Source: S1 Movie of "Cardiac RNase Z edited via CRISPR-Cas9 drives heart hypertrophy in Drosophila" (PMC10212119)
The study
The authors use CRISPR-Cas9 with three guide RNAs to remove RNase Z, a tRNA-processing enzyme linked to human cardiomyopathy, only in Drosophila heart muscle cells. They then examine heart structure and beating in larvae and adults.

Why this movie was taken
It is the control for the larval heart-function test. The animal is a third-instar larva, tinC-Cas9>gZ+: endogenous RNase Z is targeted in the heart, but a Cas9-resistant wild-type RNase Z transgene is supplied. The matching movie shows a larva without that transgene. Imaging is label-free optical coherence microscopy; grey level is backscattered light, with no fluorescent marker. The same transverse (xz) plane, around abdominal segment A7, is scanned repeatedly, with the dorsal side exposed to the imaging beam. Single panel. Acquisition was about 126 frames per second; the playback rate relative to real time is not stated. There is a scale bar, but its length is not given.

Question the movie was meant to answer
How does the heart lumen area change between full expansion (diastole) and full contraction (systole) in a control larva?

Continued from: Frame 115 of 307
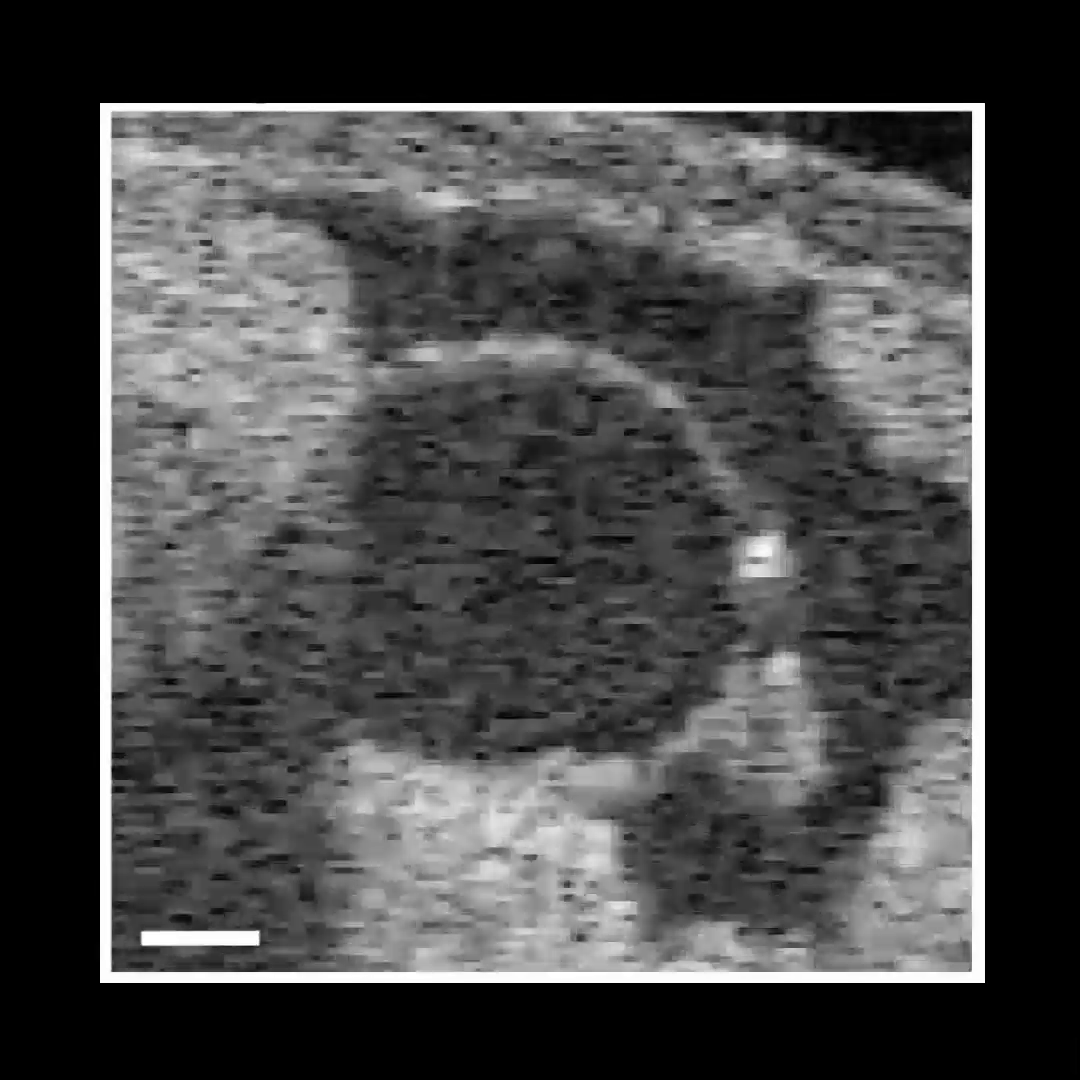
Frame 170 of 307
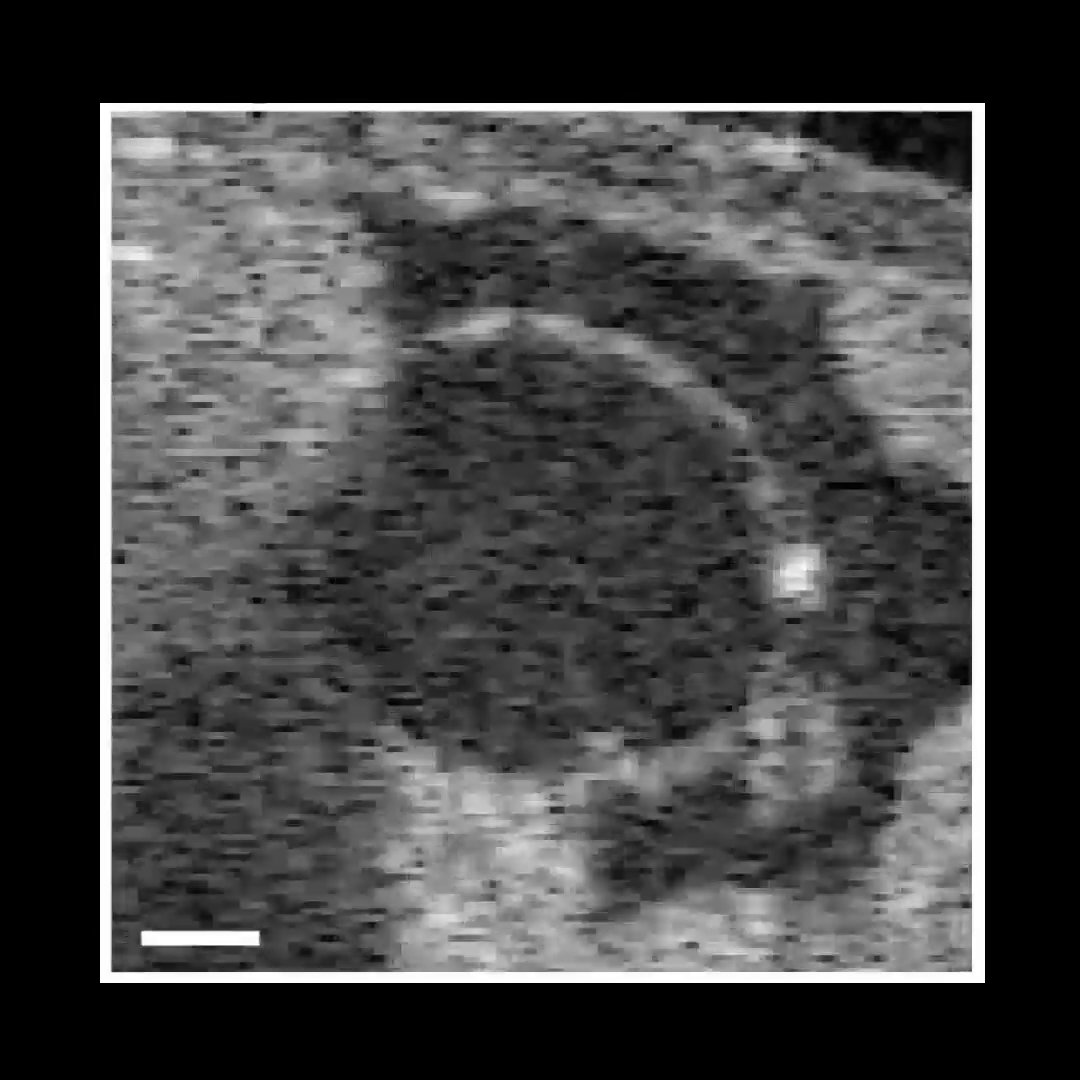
The heart keeps its rhythm and stroke for five more beats: its cardiomyocytes still close the lumen to a ring of just under a tenth of its diastolic area, and it refills to a similar size. This continues to fit preserved contraction and relaxation with the resistant RNase Z.

The surroundings have changed more than the heart. Lateral fat body bulges farther toward the tube, continuing a slow advance, the ventral lobe is narrower, and the diastolic roof lies nearer the dorsal body wall. These differences persist through the beat, so the larva probably shifted slightly or its fat body slid through the plane. A small knob projects inward from the floor. It stands up just after reopening and is lower a frame later in more than one beat, so a wall fold or part of an ostial valve is more likely than a fixed nuclear bulge.

Closure itself is uneven: over half the area goes within two frames in mid-contraction, then shortening slows before rapid reopening. Even so, the fastest closing step is slower than reopening. The putative pericardial cell looks two-lobed in late systole, so it may be two neighbouring cells, or one cell cut at another level.

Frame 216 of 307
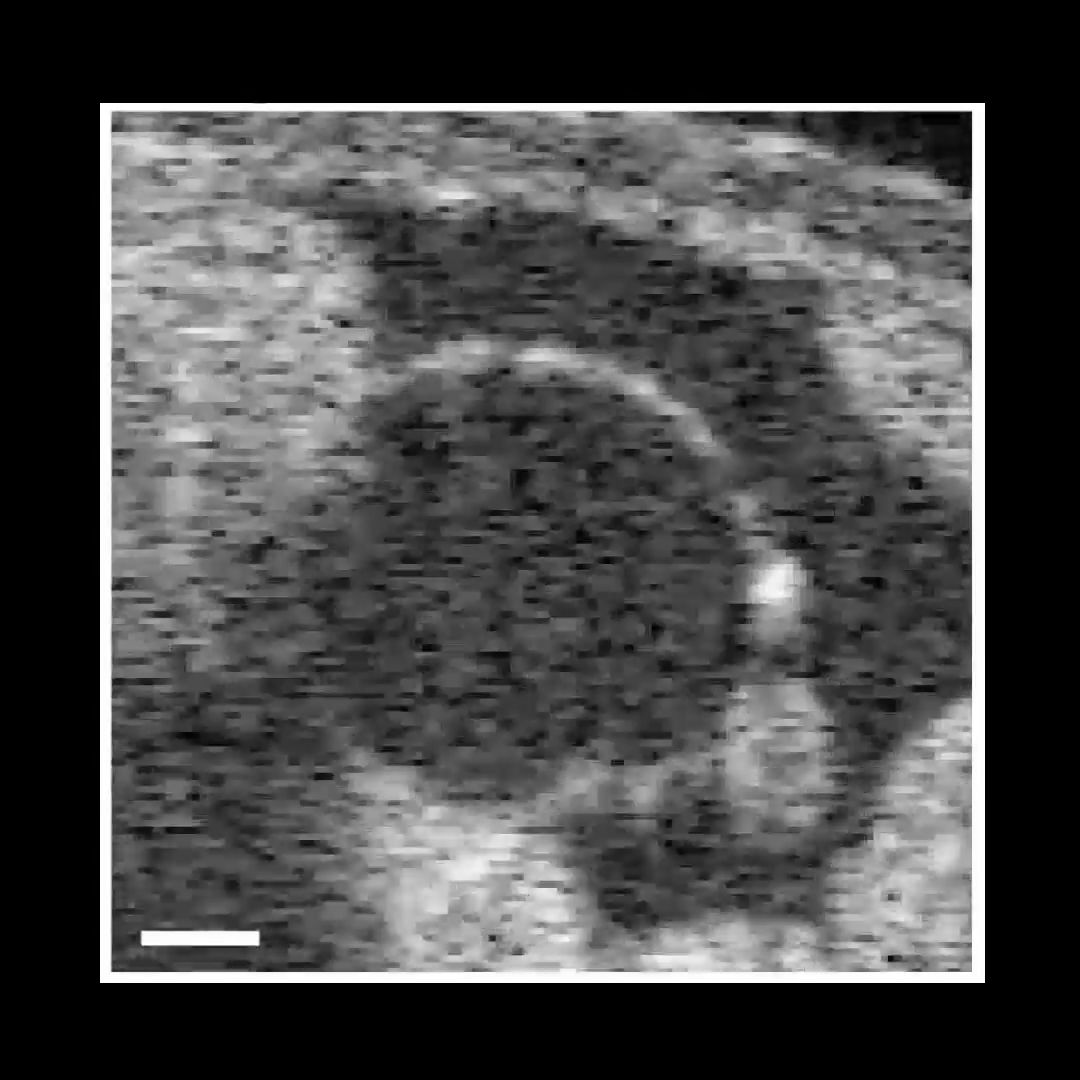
The heart holds its cycle through four more beats: its cardiomyocytes still reduce the lumen to a ring of about a tenth of its diastolic area or less, and it refills to its former size. Contraction again removes most of the area within a few frames, the ring then narrows into a tilted slit, and the wall springs wide within two frames. The diastolic roof lies slightly lower at the same moment of several successive beats, but the filled area is unchanged, so this is a small shift in position and not weaker filling. Contraction and relaxation look stable with resistant RNase Z.

The knob on the floor repeats its movement. It stands up into the lumen just after reopening, then lies nearly flat one frame later. A soft wall fold being stretched out, or an ostial flap moved by inflow, would explain that, though motion through the plane is possible.

A faint speck appears inside the lumen early in contraction. It may be a hemocyte carried in the hemolymph, but a single sighting cannot show flow. Another speck just outside the wall moves inward with the contracting heart over about four frames, so it may be a cell or a bit of matrix attached to it.

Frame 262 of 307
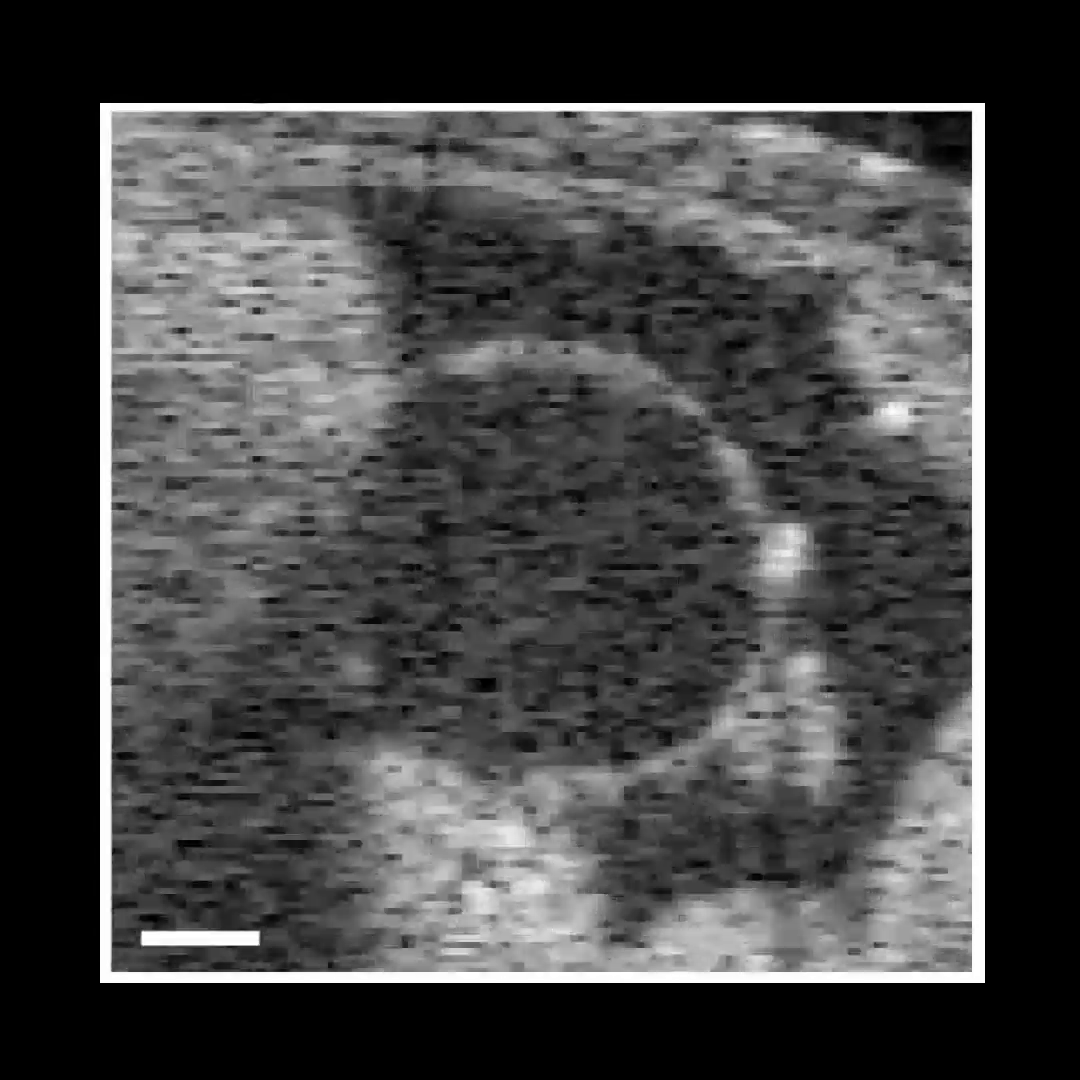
The heart still beats at the same stroke after four more cycles: its cardiomyocytes close the lumen to a ring of just under a tenth of its diastolic area, and it refills to its earlier size. Most closure again comes within three frames. In the latest beat the flattened tube reaches only about a quarter of its full area one frame after reopening starts, then nearly all of it in the next. Repeated beating therefore brings no visible loss of contraction or relaxation in this rescued heart.

A thin strand runs from the contracted ring toward the lateral tissue, and the roof and floor then stretch that way as the slit forms. This favours lateral attachments, perhaps alary muscle or matrix, pulling the tube wide, although a neighbouring stretch of heart remains possible.

The floor is uneven early in reopening and smooth at full expansion, which supports a soft fold being stretched out.

A bright spot has appeared in the lateral tissue opposite, probably a tracheal branch brought into the plane by drift. It barely moves while the heart contracts, so the contraction is the heart's own. As the heart refills, the spot and the dorsal body wall both slip sideways by about a twentieth of the heart's diameter, and the cuticle surface edges into view, so the larva itself has probably begun to move.

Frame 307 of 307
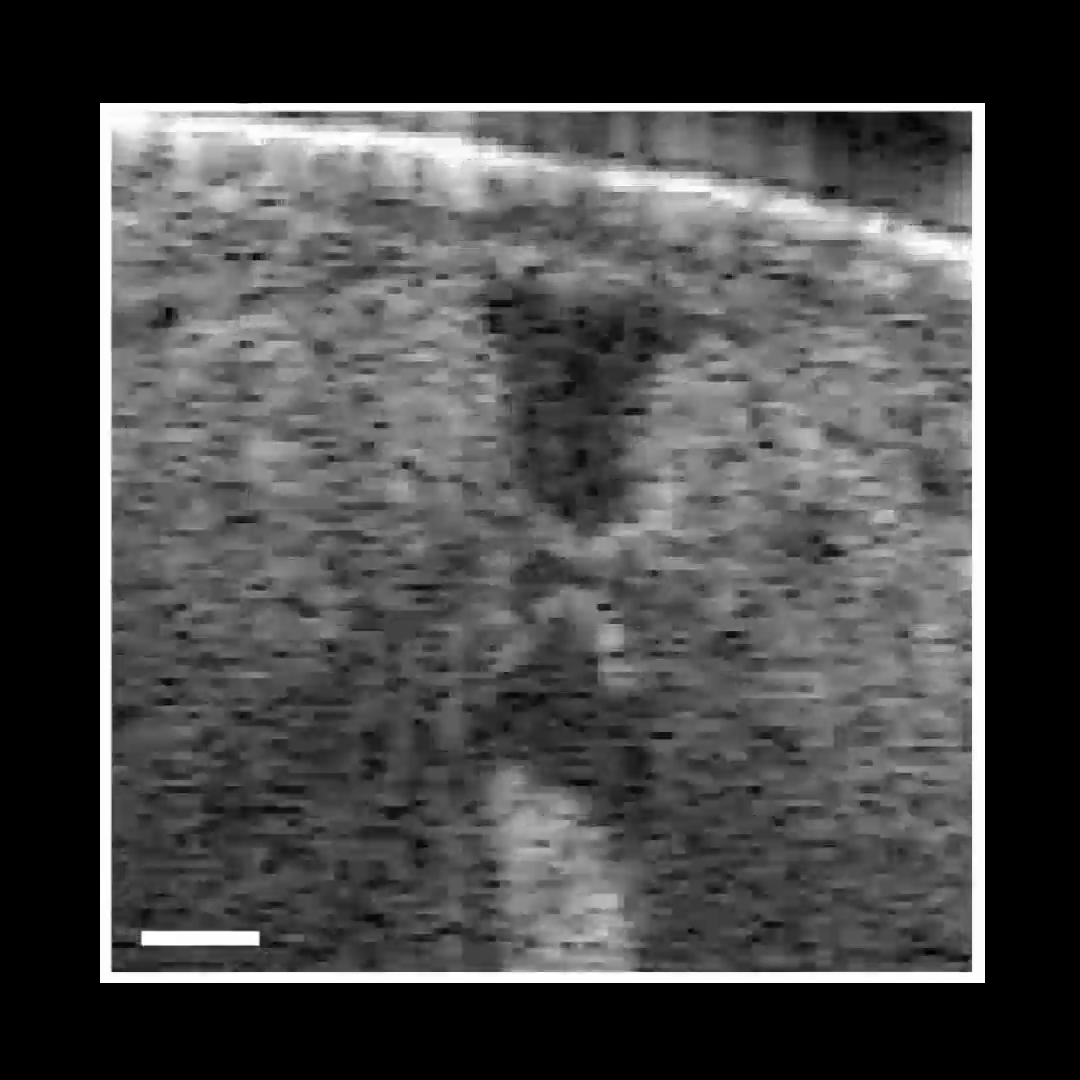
The heart keeps contracting while the larva moves. Three full beats pass with the usual ring, tilted slit and refilling, but meanwhile the dorsal body wall sinks deeper into the view. During the third contraction a fat body lobe slides in beside the heart within about two frames, on the side of the putative pericardial cell, which is then no longer recognizable. This is therefore probably another level of the heart, reached by body-wall movement or drift. In the last beat the cardiomyocytes again cut a wide lumen to about a third within two frames and to less than a tenth as a thick ring.

The end of systole then looks different: instead of a tilted slit, the ring becomes triangular, and roof and floor buckle toward each other until only a small gap remains. Lateral attachments holding the sides could do this, but infolded ostial lips or a valve at this level would look similar. Earlier slits were also nearly shut, so this need not mean stronger contraction.

During the beat, the fat body lobes close in and the hemolymph space above the heart deepens, together filling the vacated volume. The movie ends in systole, without this beat's refilling. Overall, roughly nine-tenths closure with repeated refilling fits preserved pumping under rescue.

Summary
The larval heart is a muscular tube bathed in hemolymph. Its cardiomyocytes shorten around the lumen to eject fluid. The tube then springs open, probably because elastic attachments and matrix stretched during systole recoil. In the first beat, the wide lumen of frame 1 closed to a thick-walled ring by frames 6–9, flattened, and reopened within two frames up to frame 12. This cycle recurred every 11–12 frames, giving 26 refillings and a final 27th contraction, with a steady stroke and rhythm. Fat body yielded to the expanding heart and moved into the space it vacated, while the dorsal body wall stayed nearly still within beats until about frame 250. The surroundings drifted slowly: the putative pericardial cell pulled away from the contracted heart by about frame 60, and lateral fat body crept toward the tube from about frame 80. From about frame 260 the larva itself moved, so the last beat (to frame 307) is probably cut at another level. Sustained beating fits preserved function with Cas9-resistant RNase Z.

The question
The control heart lumen shrinks by about nine-tenths, from a wide, rounded diastolic profile to a ring of about 9% of that area (7–11% across 24 beats), then refills to its former size. Frames 1 and 7–10 show the two states, frame 12 the refilling, and the beats ending near frames 59, 115, 170, 216 and 262 repeat it. Just before reopening the lumen becomes a slit, from about 9% in the first beat to perhaps 3–6% later, but its edges are indistinct and the plane may slide. The movie answers clearly in relative terms, but not in absolute units: the scale bar has no length, and one lateral wall is indistinct in diastole. Frame 307 should be left out, because the plane changed. In the matching larva without the transgene, the lumen keeps about 40% of its diastolic area in systole. That difference fits a need for RNase Z, but these are single animals.

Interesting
1. The tube flattens into a tilted slit before springing open. Lateral attachments may pull on it as muscle force falls, making refilling elastic. In blowfly larvae, systole stretches the elastic fibres from the alary muscles more than the muscles themselves [PMC10822924]. I am moderately confident of recoil, less so of its source, since lengthwise motion could bring in neighbouring heart. Volumetric imaging, then cutting or silencing alary muscles, would test this.

2. A soft knob stands on the floor just after reopening and flattens within a frame, in several beats (around frames 113, 158, 169, 215 and 226). It may be a wall fold or an ostial flap moved by inflow; my confidence is low. Labelled cardiomyocyte membranes, imaged with tracer particles in the hemolymph, would distinguish them.

3. The putative pericardial cell follows the wall inward with a lag, and its outline changes abruptly in late systole. Compliant matrix may couple it to the heart, exposing it to cyclic strain; in other work, Pericardin-containing matrix holds pericardial cells close to the heart tube [PMC5936059]. The lag is clear, but cell identity and coupling are uncertain, and through-plane motion contributes. A pericardial-cell reporter with labelled or depleted pericardin would test this.

